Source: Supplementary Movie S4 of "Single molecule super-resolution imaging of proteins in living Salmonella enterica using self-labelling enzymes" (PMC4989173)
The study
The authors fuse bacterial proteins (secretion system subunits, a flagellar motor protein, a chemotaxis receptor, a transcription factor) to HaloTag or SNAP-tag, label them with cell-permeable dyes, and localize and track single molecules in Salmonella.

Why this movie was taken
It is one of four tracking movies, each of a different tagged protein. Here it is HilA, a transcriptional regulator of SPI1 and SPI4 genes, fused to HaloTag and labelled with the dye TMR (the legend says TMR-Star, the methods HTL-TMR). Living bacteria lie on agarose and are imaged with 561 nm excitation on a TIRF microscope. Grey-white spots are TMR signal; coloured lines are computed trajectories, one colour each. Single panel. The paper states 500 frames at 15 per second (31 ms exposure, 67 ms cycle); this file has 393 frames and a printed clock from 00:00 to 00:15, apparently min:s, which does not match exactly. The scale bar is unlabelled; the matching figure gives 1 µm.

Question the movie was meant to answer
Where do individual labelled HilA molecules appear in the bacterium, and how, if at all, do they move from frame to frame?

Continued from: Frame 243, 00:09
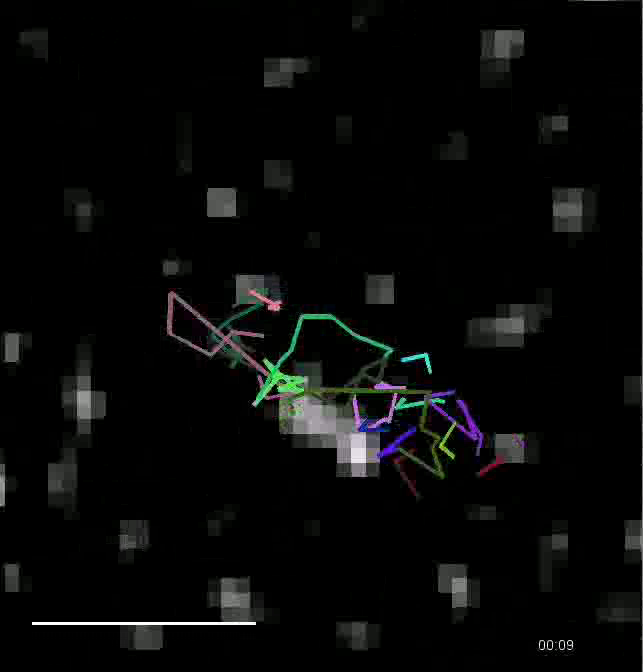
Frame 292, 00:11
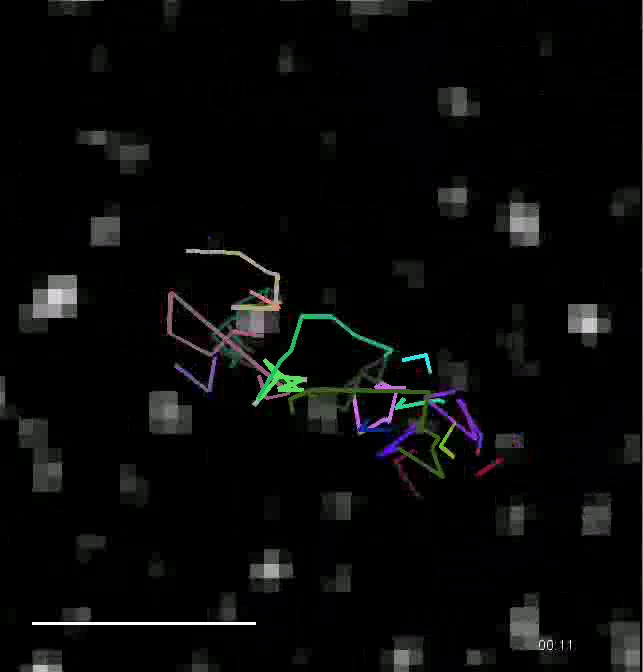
HilA carries its search outward into a less-visited part of the putative cell. Bright TMR leaves the centre and, present in every one of about ten exposures, reaches the left-hand group and runs on to its outer end, where a new track turns and runs outward. Its steps of about 0.15 to 0.27 µm imply roughly 0.2 µm²/s, probably diffusion slowed by brief nucleoid contacts. TMR is next seen up to about 0.3 µm beyond the track's end, so HilA explores more of the cell than the track records. It then moves back along the flank of the left-hand group over several exposures, where a second, short track forms; this may be the same molecule returning, but earlier gaps leave its identity open. A single compact signal also flashes for one exposure about 0.4 µm beyond the right-hand tracks, more probably loose dye than HilA.

TMR then fades and returns brightly but briefly near the centre, with a weaker signal at the outer left at the same moment, so at least two dyes remain. Finally one HilA lies at the outer end of the left-hand group for four exposures, staying within about 0.1 µm, before dropping to background in a single exposure. So short a pause could be a brief nucleoid contact or slow motion near the cell end; it is far shorter than the earlier knot. The loss fits blinking, bleaching or defocus.

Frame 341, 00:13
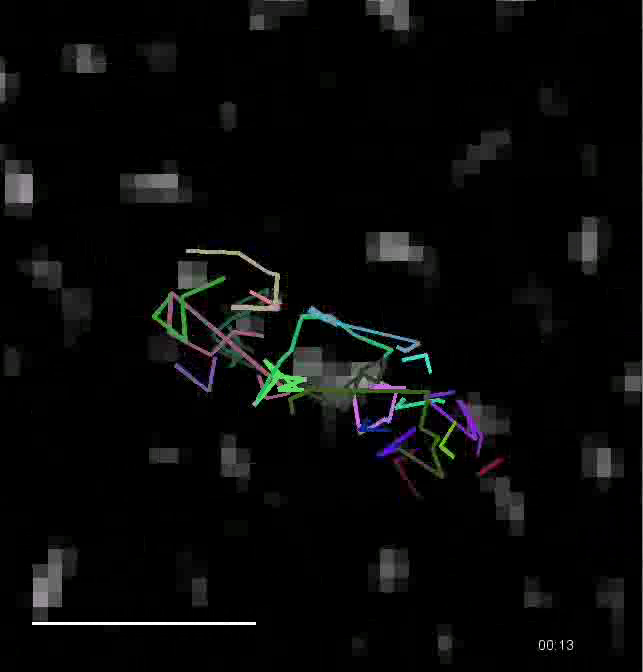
At least one labelled HilA is still searching, again with uneven speed. Bright TMR reappears at the outer edge of the left-hand group as a streak about 0.45 µm long, either a molecule moving during the exposure or two overlapping. A new track there doubles back in steps of 0.13 to 0.2 µm, roughly 0.12 µm²/s, probably diffusion slowed by brief nucleoid contacts.

After a spell near background, HilA is seen at the centre for seven exposures, sometimes elongated. Its track first shuffles in a tight cluster and later makes a link of about 0.4 to 0.5 µm toward the right. That link bridges at least three cycles, during which bright TMR lay about 0.2 µm off the cluster, so its length does not measure one jump. The signal itself moves about 0.35 µm between two exposures, roughly 0.4 µm²/s if it is one molecule at the stated cycle. It then stays within about 0.1 µm for three exposures while dimming. A short spell of faster motion between nucleoid contacts would fit, although a dim remnant at the centre leaves a second molecule possible.

Only weak central TMR, no brighter than background, now remains. The long dark gaps support few active dyes, and neither track shows lasting binding.

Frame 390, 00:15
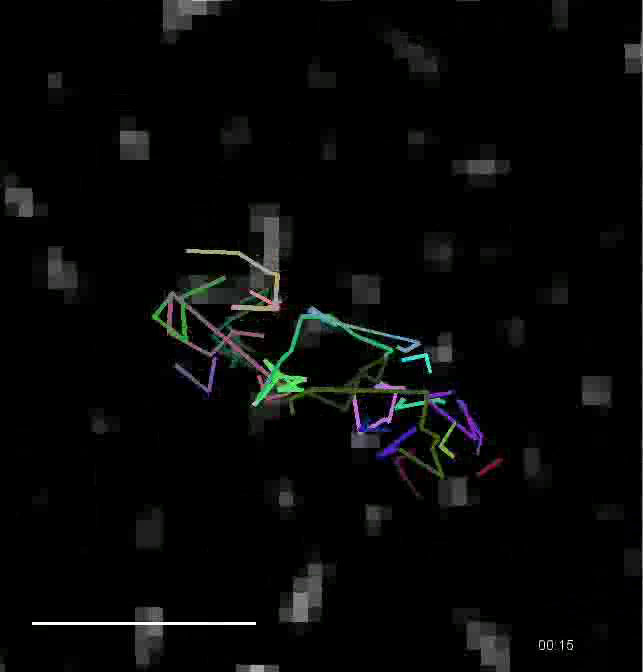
HilA is still seen on both sides of the putative cell at the end, but in runs too short or too irregular to be tracked. TMR first moves from the centre into the left-hand group over five exposures in steps of 0.15 to 0.4 µm. In the next exposure it appears on the right, about 0.8 µm away. Dim TMR was already there beforehand, so a second molecule is likelier than one fast crossing. Scattered single sightings follow on both sides. The clearest is on the right, where bright, compact TMR lasts three exposures with steps of 0.1 to 0.2 µm, probably HilA slowed by brief nucleoid contacts. TMR then reappears near the left-hand group and fades, and later a bright signal flashes for one exposure at its outer flank before dropping to background.

An isolated flash well outside the tracked area, similar in brightness to some of these sightings, is probably loose dye and warns against counting every isolated spot as HilA. With few active dyes left, the absence of new tracks says little about mobility.

Overall, the movie favours HilA roaming a shared volume at variable speed, with one candidate binding event. My diffusion estimates assume the stated cycle and would be about 1.8-fold higher by the printed clock.

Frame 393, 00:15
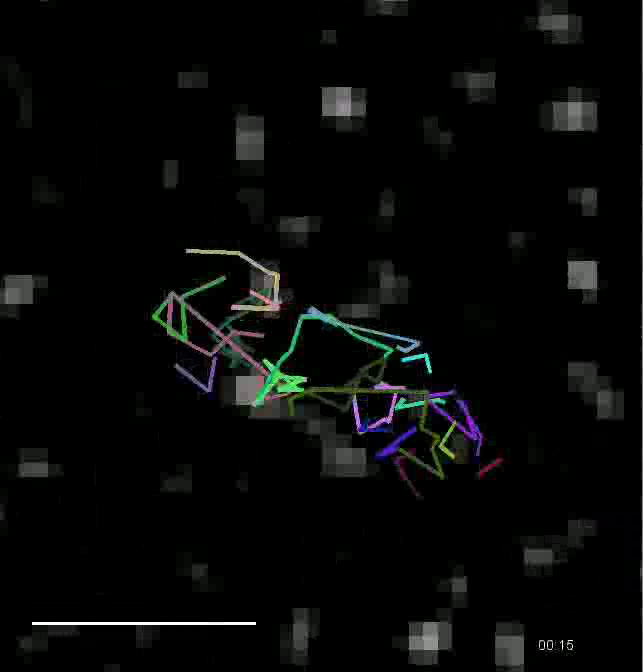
At least one HilA fusion probably still carries an active dye at the very end. From near-background, bright, compact TMR appears for one exposure within the left-hand group, near where earlier tracks ran and about 0.25 µm from the bright signal seen there two exposures before. If both are one HilA, that displacement suits the slowed diffusion seen earlier, but the blank exposure between them leaves its identity open. The abrupt appearance fits recovery from a blink or entry into the illuminated layer.

In the last two exposures the TMR left in this area is about as weak as specks outside the tracked area, so it cannot be followed as HilA and gives no step size. The sudden loss fits blinking, faster motion, defocus or bleaching, and no new track forms. This brief return adds no evidence for promoter binding; the earlier tight knot remains the only candidate.

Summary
HilA is a DNA-binding activator. From other work, it must find its SPI1 and SPI4 promoters by diffusing and testing nucleoid DNA. Here, HaloTag-bound TMR shows labelled HilA moving irregularly through a shared volume, probably one bacterium. At 00:00, four bright signals lie close together; within a second they shift, smear, merge and separate, and around 00:01 up to six peaks are visible, so crowding looks like chance overlap. Most tracked steps are 0.1 to 0.3 µm, probably diffusion slowed by brief nucleoid contacts. One molecule stays within about 0.1 µm of one point for 27 successive exposures before 00:03, the only candidate for sustained binding. From about 00:03, signals become sparse as dyes bleach, blink or leave focus, and often one signal is seen at a time. HilA still crosses between regions by 00:05, 00:07 and 00:09 and extends outward by 00:11; the last new track forms by 00:13. The last sightings, at 00:15, are too brief to track.

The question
The movie answers this partly. HilA appears throughout an elongated area about 1.7 µm long and 0.6 µm wide, and does not concentrate at one site, edge or pole. It moves in irregular, reversing steps, without sustained directed motion. The 00:00 and 00:01 frames show rapid rearrangement; the 00:09 frame shows tracks joining both sides, plus one tight knot. In the sparse part after 00:03, a lone bright signal shifts by a median of about 0.18 µm to the next exposure, and by more than 0.3 µm in about a quarter of cases. The movie does not show where HilA sits relative to membrane or nucleoid, because neither is visible. Diffusion rates and binding times remain uncertain: molecules overlap and blink, links may swap identities or bridge missed exposures, fast molecules are missed, and the printed clock disagrees with the stated cycle. Background specks look brighter when TMR is absent, so displayed brightness is not a quantitative measure.

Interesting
First, one HilA formed a tight knot for about 1.0 s by the clock, or 1.8 s at the stated cycle, while others kept moving, and was lost in a single exposure. It could be promoter binding, a slow non-specific contact or a larger complex. Its apparent diffusion, below about 0.03 µm²/s, resembles the immobile class of SsrB in Salmonella [PMC6557628]. Confidence is low to moderate, from one event. Test a DNA-binding mutant and a fluorescently marked SPI1 locus, using spaced exposures to separate release from bleaching.

Second, short steps are mixed with jumps of about 0.6 µm between consecutive exposures, one within a track (00:09) and others between lone signals (00:05). The long link at 00:13 bridges several exposures and does not count. HilA may switch between DNA-slowed and free diffusion; SsrB likewise has transiently bound (0.14 to 0.25 µm²/s) and free (about 1.5 µm²/s) classes [PMC6557628]. Confidence is moderate for mixed mobility, low for individual switches. Test with sparser labelling, faster stroboscopic exposures, multi-state analysis and free HaloTag as control.

Third, the signals cover most of an elongated, cell-sized area with no obvious excluded zone and no enrichment along its edges. HilA may sample both nucleoid and surrounding cytoplasm rather than remain on DNA. Confidence is low, since this is one putative cell seen in projection. Test with nucleoid and membrane stains, comparing SPI1-inducing and non-inducing conditions.

